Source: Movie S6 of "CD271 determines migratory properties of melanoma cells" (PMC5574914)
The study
The authors examine the nerve growth factor receptor CD271 in human melanoma and its brain metastases. They test what it does in cell migration using cultured melanoma cells in which CD271 is stably knocked down by shRNA, compared with control-shRNA cells and GFP-expressing cells.

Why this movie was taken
It belongs to a set of live-imaging scratch-wound assays (Movies S4-S6) on the patient-tumour-derived melanoma strain T20/02. Cells were seeded at 30,000 per well in a 96-well plate and a straight wound was made with a wound-maker tool. Green is GFP fluorescence in the cells. The file does not say which condition is shown; from the order in the text it is probably the GFP-expressing cells, but this is unsure. Single panel, one frame every 3 h; the printed clock runs from day 0, 21:00 to day 4, 3:00 (78 h) and is not set to zero at the first frame. Field 1.43 x 1.97 mm; scale bar 300 µm.

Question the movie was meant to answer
What do the cells at and behind the wound edges do over time, and does the width of the gap change?

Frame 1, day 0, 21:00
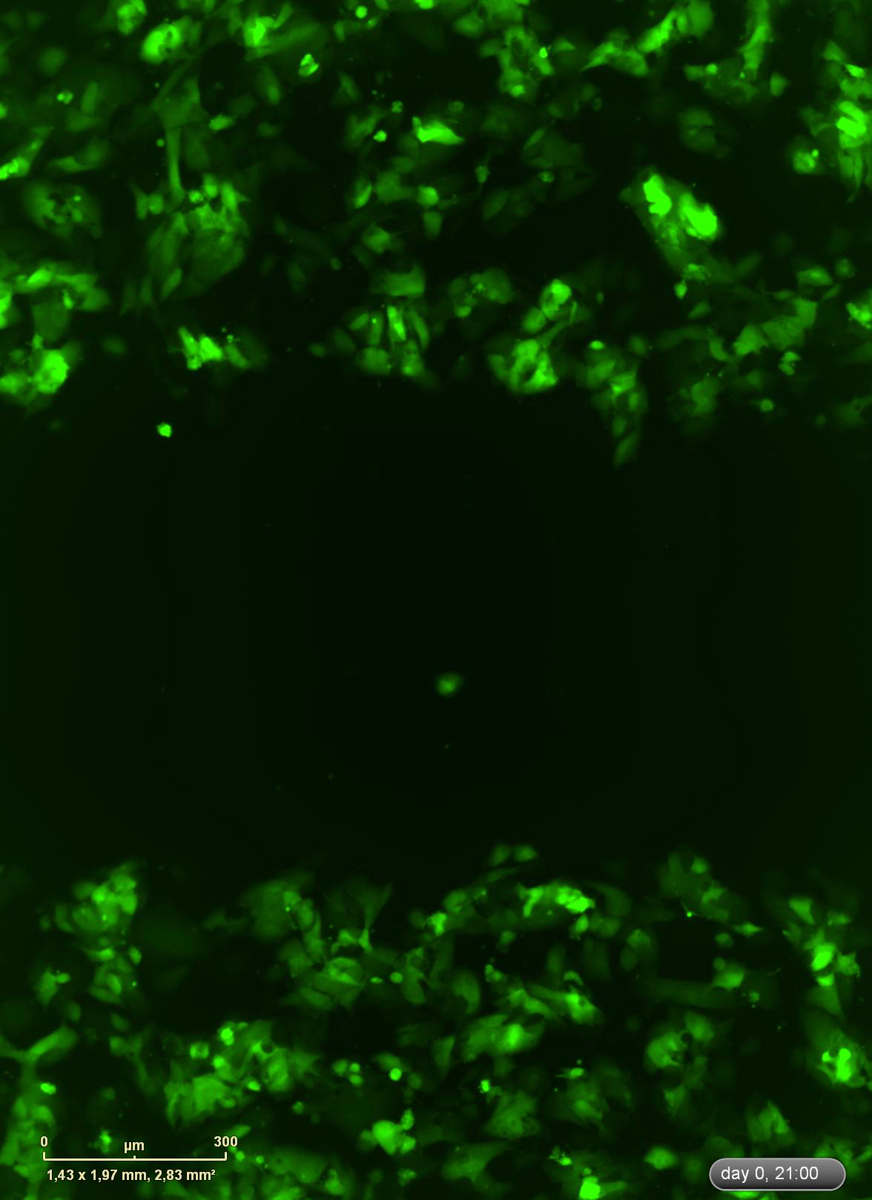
These patient-derived melanoma cells can close a scratch by crawling into it, by dividing behind the edge and crowding neighbours forward, or both. In other migrating cells, losing neighbours on one side lets actin-driven protrusions extend into the open space, grip the substrate through integrins and pull the body along by myosin contraction. Melanoma cells are neural-crest derived and often move as individuals or loose streams rather than as a tight epithelial sheet. CD271, a neurotrophin receptor linked to migratory melanoma states, is what the study manipulates; this movie is probably the GFP-expressing comparison, so GFP marks cell bodies and does not report CD271 activity.

At this point two cell populations face each other across a nearly empty gap, roughly 750-800 µm wide. The fronts are ragged: clusters and short tongues of cells alternate with recesses, and no continuous leading row has formed. Behind them, spread polygonal and spindle-shaped cells mix with small, bright, round ones, which could be dividing, dying or loosely attached. GFP level varies widely, so dark patches may hold dim cells. Two isolated rounded bodies lie in the gap, probably scratch leftovers. One frame cannot show whether the edges have already advanced since wounding.

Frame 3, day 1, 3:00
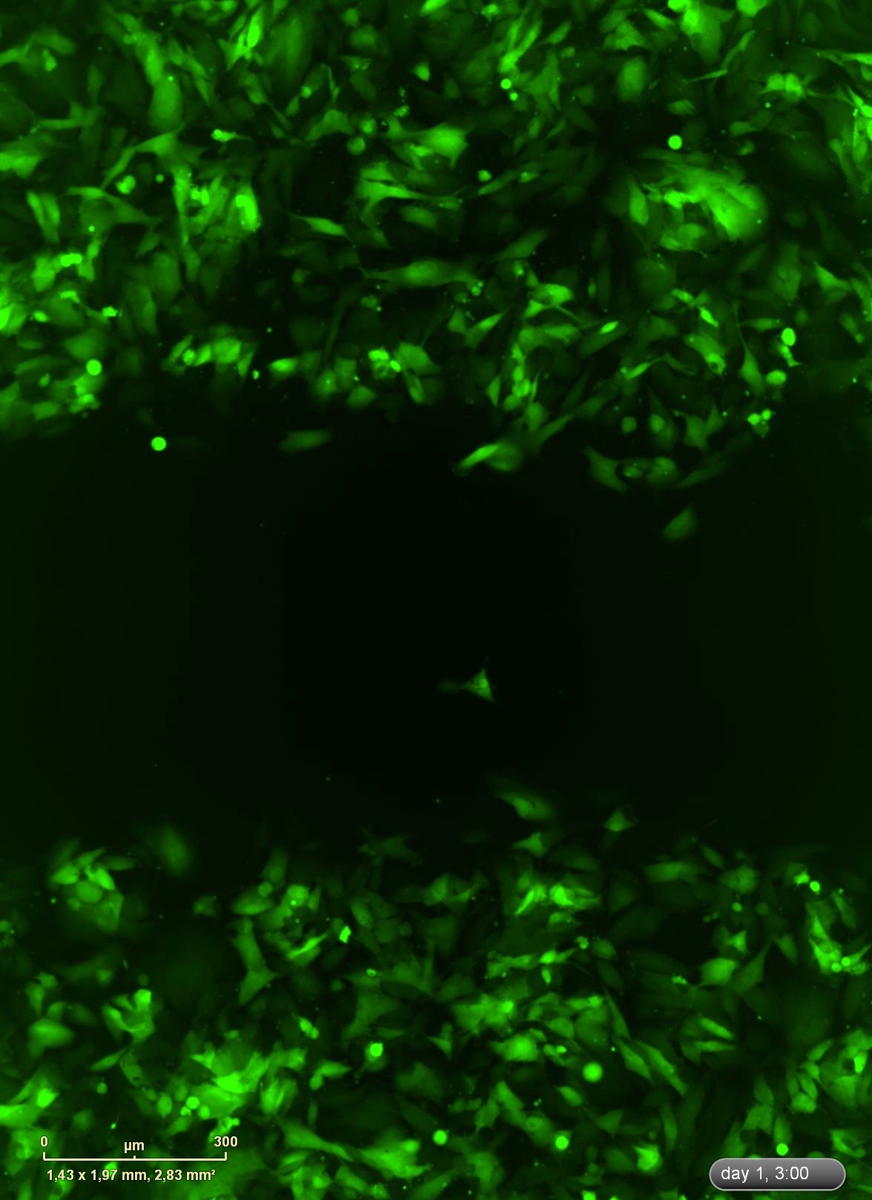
The melanoma cells are switching from compact clumps to spread, motile shapes, and both populations begin to enter the gap. Behind the upper edge, a tight bright cluster loosens and flattens, and the spaces between islands fill with spindle-shaped and polygonal cells. Six hours is too short for division alone to do this. Spreading and local crawling, probably as cells re-adhere after seeding and wounding, explain it better, although brighter or better-focused dim cells may add to it.

The advance is uneven: elongated cells lead in places and one has detached ahead of the upper front, while other stretches barely move. The foremost cells sit roughly 50-100 µm further in, consistent with individual migration driven by actin protrusion rather than sheet movement. The gap has narrowed modestly.

The isolated body mid-gap was not simply debris: it is a live cell that has spread into a triangle with processes and shifted about 50 µm. The other stays round.

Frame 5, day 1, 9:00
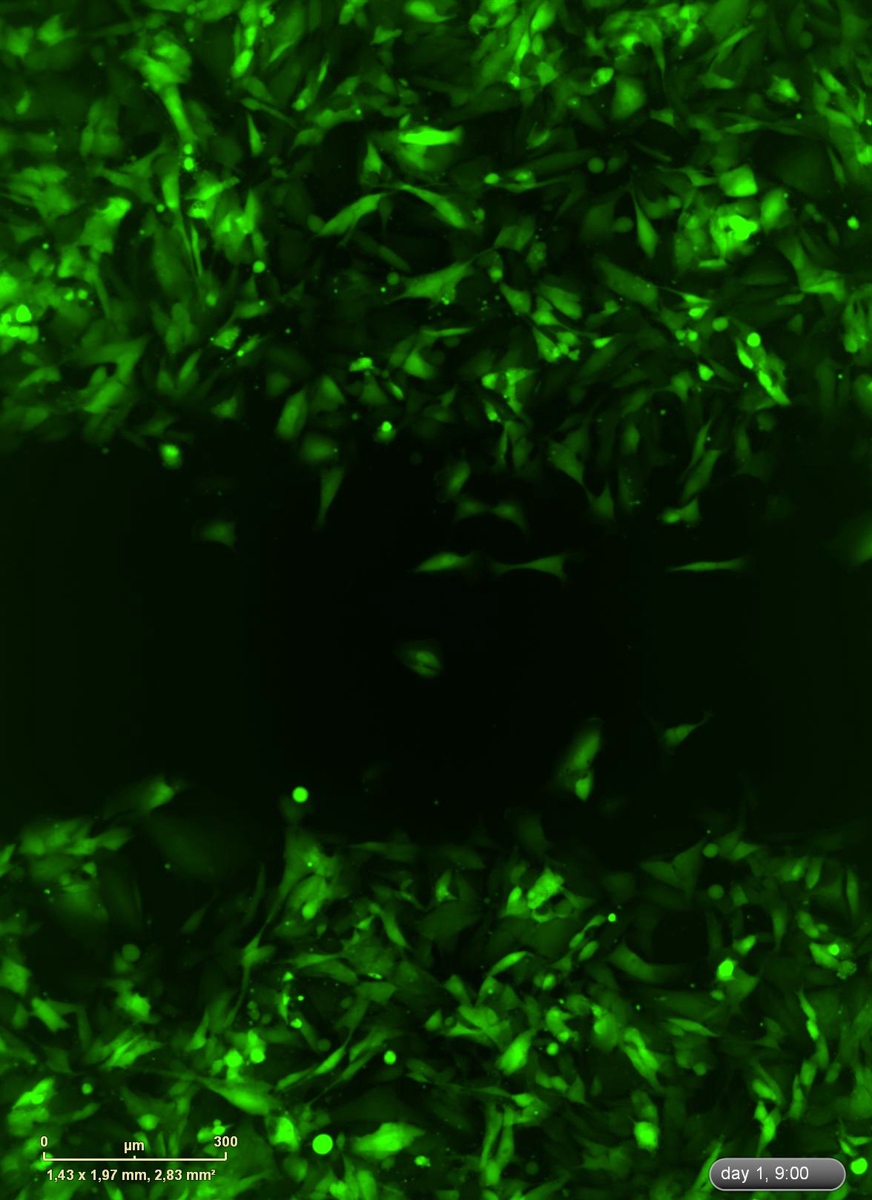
The melanoma cells now invade the gap mainly as individuals. They outrun the dense fronts, which have advanced only slightly in places. Ahead of the upper edge, several spindle-shaped cells have separated, and the foremost sit roughly 70 µm beyond the earlier scout and over 150 µm beyond the previous leaders there. That scout moved quickly at first, then stretched parallel to the wound and gained little ground, so movement is not steadily aimed across the gap. At the lower edge, two cells also detach and travel about 100-180 µm, while most of the crowd behind stays put.

The mid-gap cell drifts about 100 µm and loses its triangular shape, a sign of protrusions being rebuilt and retracted without neighbour contact. The other isolated body, still round at 6:00, has spread a flattened skirt by 9:00, so it too is a live cell re-adhering slowly rather than debris. Speeds of about 15-30 µm/h fit mesenchymal crawling better than pushing by division. Some front cells remain joined by thin processes, either loose contacts or recently divided daughters. A beaded, fragmented body appeared briefly at the upper front, probably a dying cell.

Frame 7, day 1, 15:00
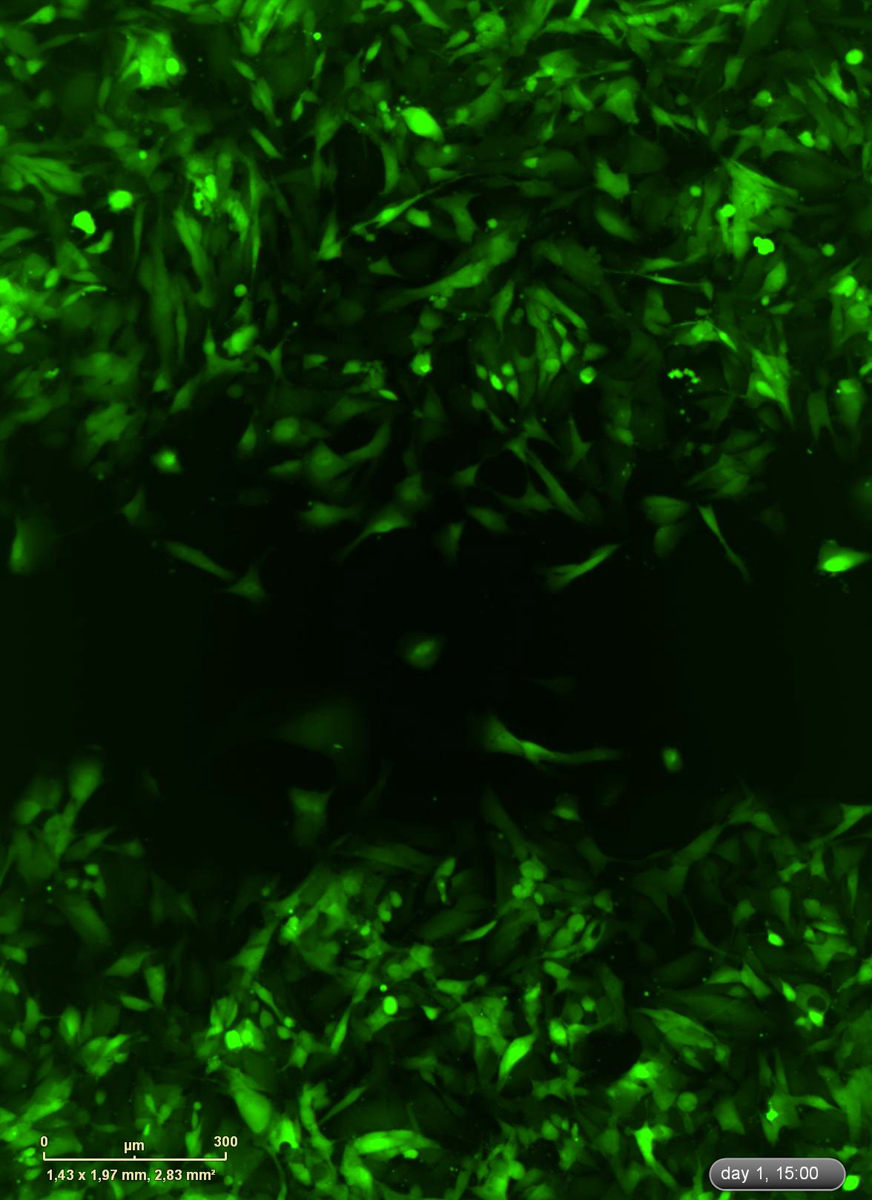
The melanoma cells close the gap this interval partly because followers fill the loose zone behind the upper leaders, and partly because one exceptional cell strides in from the lower side. Cells now occupy much of the space between the upper crowd and its former scouts, yet the foremost cells there are hardly further in. A typical cell-free stretch shortens from about 540 to 410 µm.

The fastest mover is a very large, dim, flat cell, roughly 100 µm across. It leaves the lower front and covers about 300 µm diagonally in 6 h, near 50 µm/h, with a curved, drawn-out margin, which suggests active crawling. Its dimness probably reflects a thin body, low GFP or both.

Other isolated cells wander. At the lower side, one stretches out along the wound while drifting about 80-90 µm sideways, another falls back about 40-50 µm and rounds up, and the mid-gap cell stays put. This suggests persistent protrusion but weak steering, with more net progress where crowding or neighbour contact biases movement outward.

Near the upper front, a bright round body appears and then spreads; it could be a resettling cell or one that rounded for division. A beaded cluster deeper in the upper population is probably a dying cell fragmenting.

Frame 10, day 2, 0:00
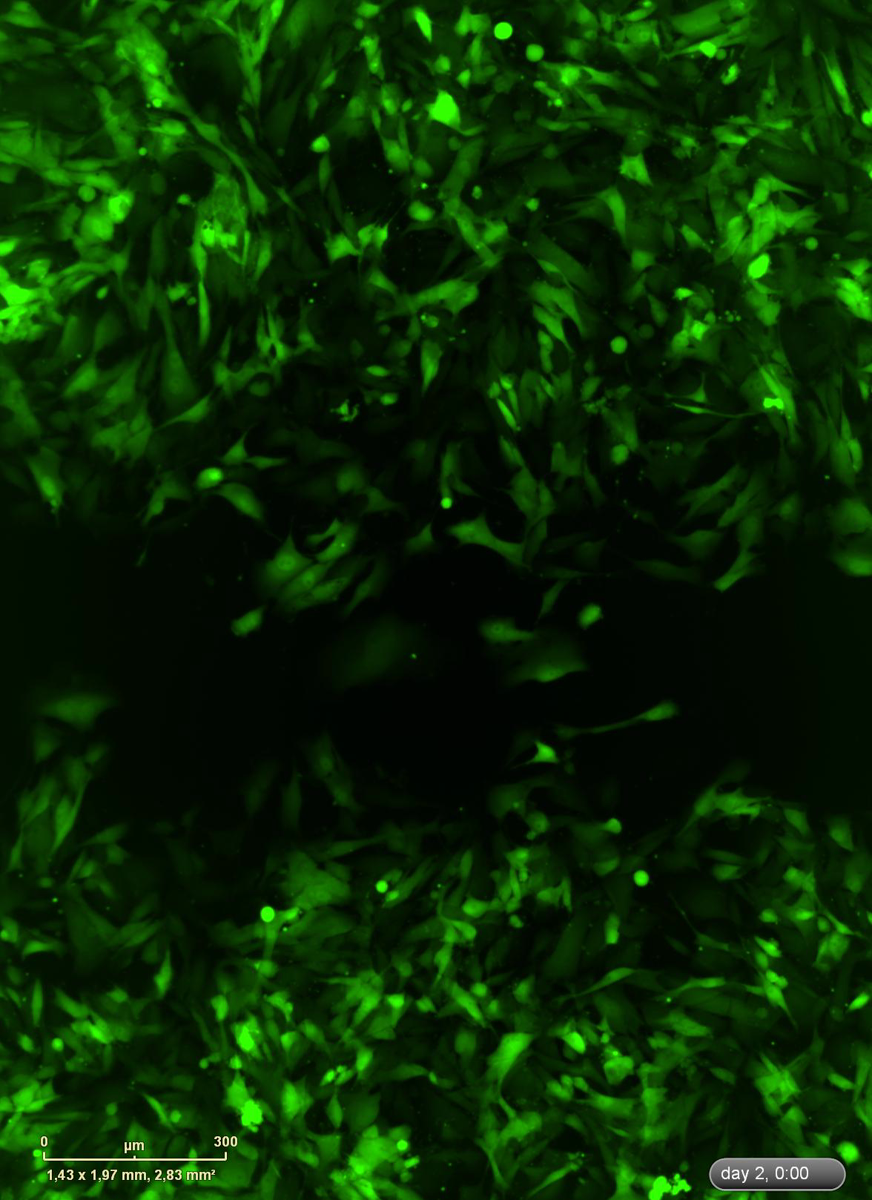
The melanoma cells are now breaking up the gap from the middle. The upper population enters as spindle- and polygon-shaped cells, some in a loose group about 50-100 µm beyond neighbouring stretches, while scouts from both sides form a sparse, broken line of cells near the centre. A typical cell-free stretch is now about 300 µm, but up to about 500 µm stays open where no scouts have gone. The lower crowd advances less, though its left-hand flank has sent cells about 100 µm further.

Movement is intermittent: the large, flat cell from the lower side covers about 110 µm diagonally in the first 3 h and 50 µm in the next, ending about 120 µm nearer the upper side, then nearly stalls for 3 h. One cell trails a long thin process, probably a rear that has not yet detached, as is common in mesenchymal crawling.

The body that first sat alone just ahead of the upper edge now lies within the advancing crowd, still bright and thick and without an obvious daughter pair, which favours slow, incomplete spreading over division. A ragged fragmented body there suggests continuing cell death. The interior shows no obvious thinning, so division may be replacing emigrants, but this is not directly seen.

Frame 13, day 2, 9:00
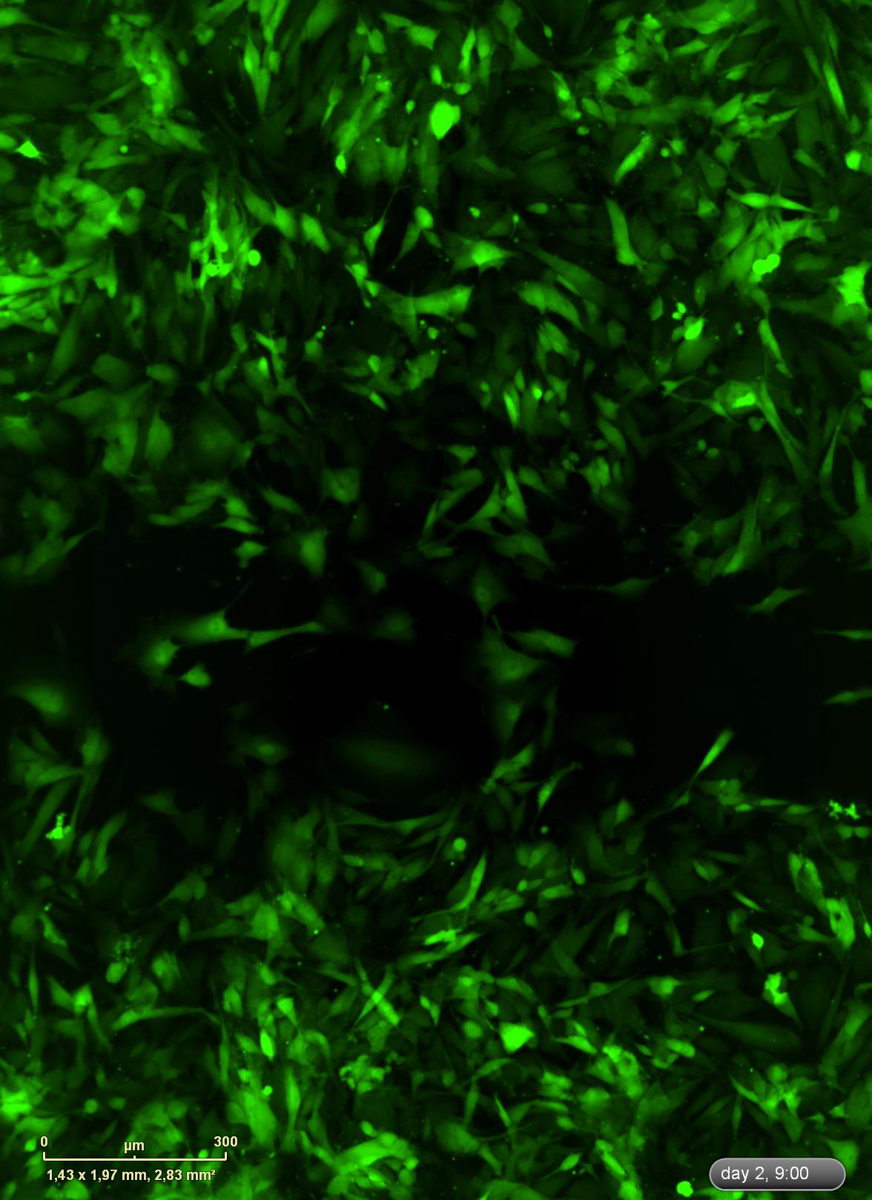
The two melanoma populations now meet through a loose chain of single cells, so the wound closes by local bridging rather than by two fronts arriving together. Right of the middle, a large star-shaped cell and its neighbours string out from the upper side by 6:00, and spindle cells continue the line to the lower crowd by 9:00. Elsewhere, roughly 200-300 µm stays open.

The loose upper group has split: its members spread sideways and inward, and some keep thin processes between them. The dim, flat cell that had crossed toward the upper side reverses and returns about 170 µm to the lower edge, changing orientation on the way. This strengthens the case for weak steering, with protrusions rebuilt on new sides, although its blurred outline leaves passive drift possible.

Fragmenting clusters appear at the upper front at 3:00 and vanish within 3 h; others later appear near the lower edge. These are probably apoptotic cells that then detach. Division is still not clearly seen.

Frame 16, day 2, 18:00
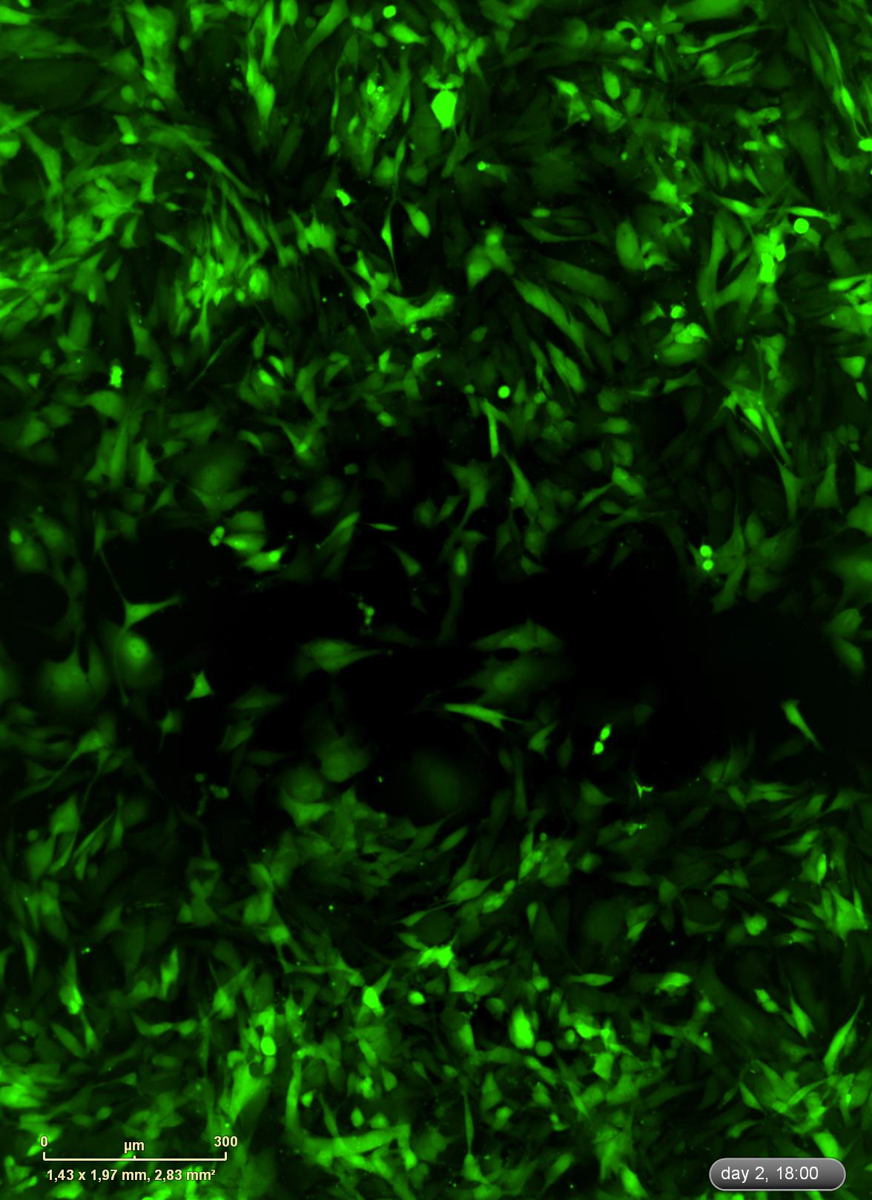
The melanoma cells are thickening local bridges, so closure stays strongly uneven along the wound. On the left flank, cells from the lower side move up and form a loose meshwork with upper-side cells, including a star-shaped cell with a long, thin process. The central chain persists but is rearranged, and two cells that had been joined by a process separate by 12:00. The right stretch remains roughly 300 µm wide and nearly empty, consistent with closure depending on where scouts happen to wander.

Division now becomes a plausible contributor. Bright, rounded, equal-sized pairs appear behind and within the gap, as expected of new daughter cells, though 3 h sampling catches none from rounding through separation to re-spreading. The lobed clusters at 12:00 and the fragments trailing into the gap at 18:00 look more like apoptosis.

The large, flat cell near the lower edge becomes rounder and shifts about 110 µm along the wound in short, similar steps. Spindle cells behind it bend around its outline, so it seems to hold ground on the substrate. It is better read as one spread, slowly crawling cell than as loose material drifting, though its blurred margin hides any protrusions.

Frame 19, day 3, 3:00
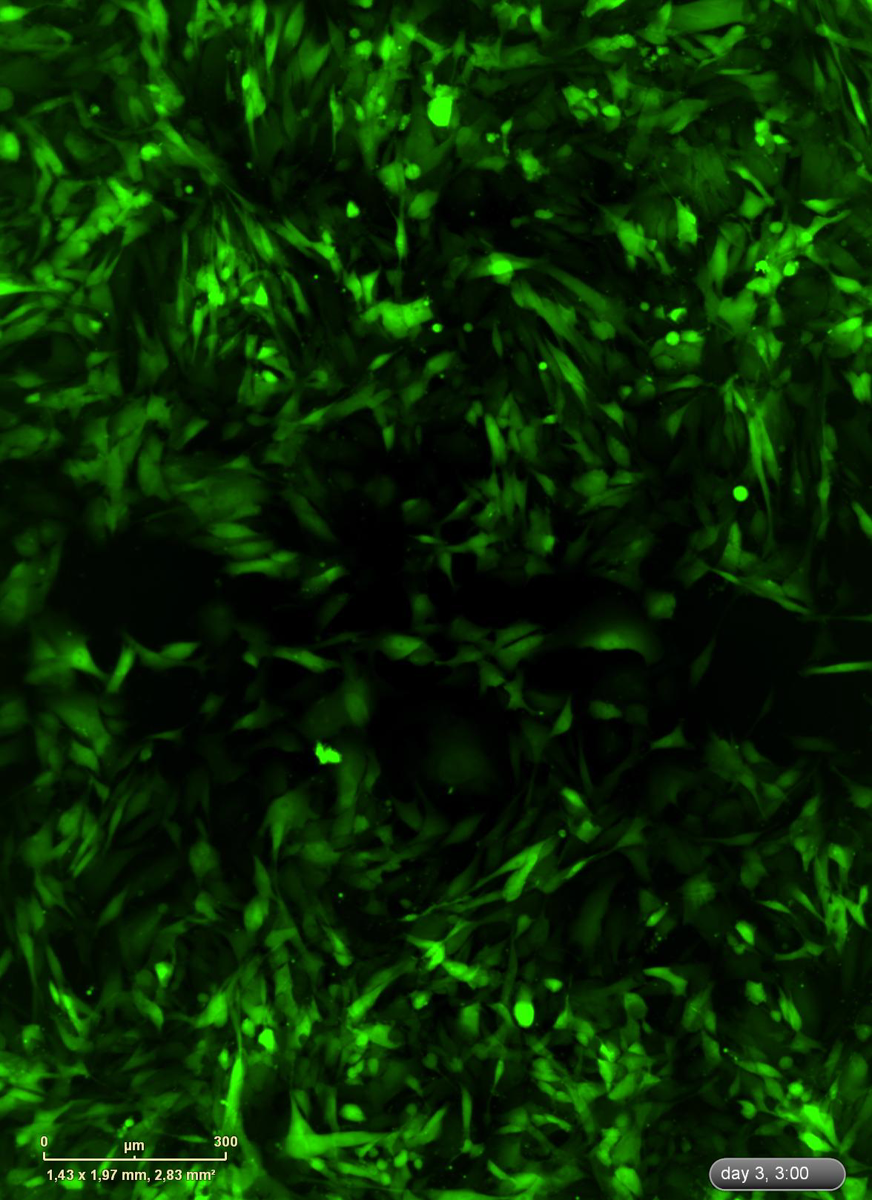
The melanoma cells rearrange their bridges with almost no net gain: they form a broken chain running along mid-wound, but the total uncovered width stays near 340 µm over these 9 h. The gap now persists mainly as separate pockets. The right-hand stretch, nearly empty before, shortens as spindle cells enter from both fronts. The left pocket stays roughly 150 µm deep and even loses a bridge: the star-shaped cell narrows to a spindle by 0:00, and by 3:00 its body and long process have left, probably as it retracted toward the lower cells. Contacts across the gap are therefore provisional. Beside that pocket, upper-side cells pack side by side with a shared orientation, perhaps aligned by crowding.

Division gains support: the bright pairs in the gap and at the right upper front are gone within 3 h, with small spindle cells near those sites, as expected of daughters re-spreading, though detachment remains possible. Death probably continues too, since the fragments in the gap disappear. Below the central chain an elongated cell at 0:00 is replaced by a bright, lobed body at 3:00; this could be apoptotic blebbing or a blebbing cell that has rounded up, and one frame cannot separate them.

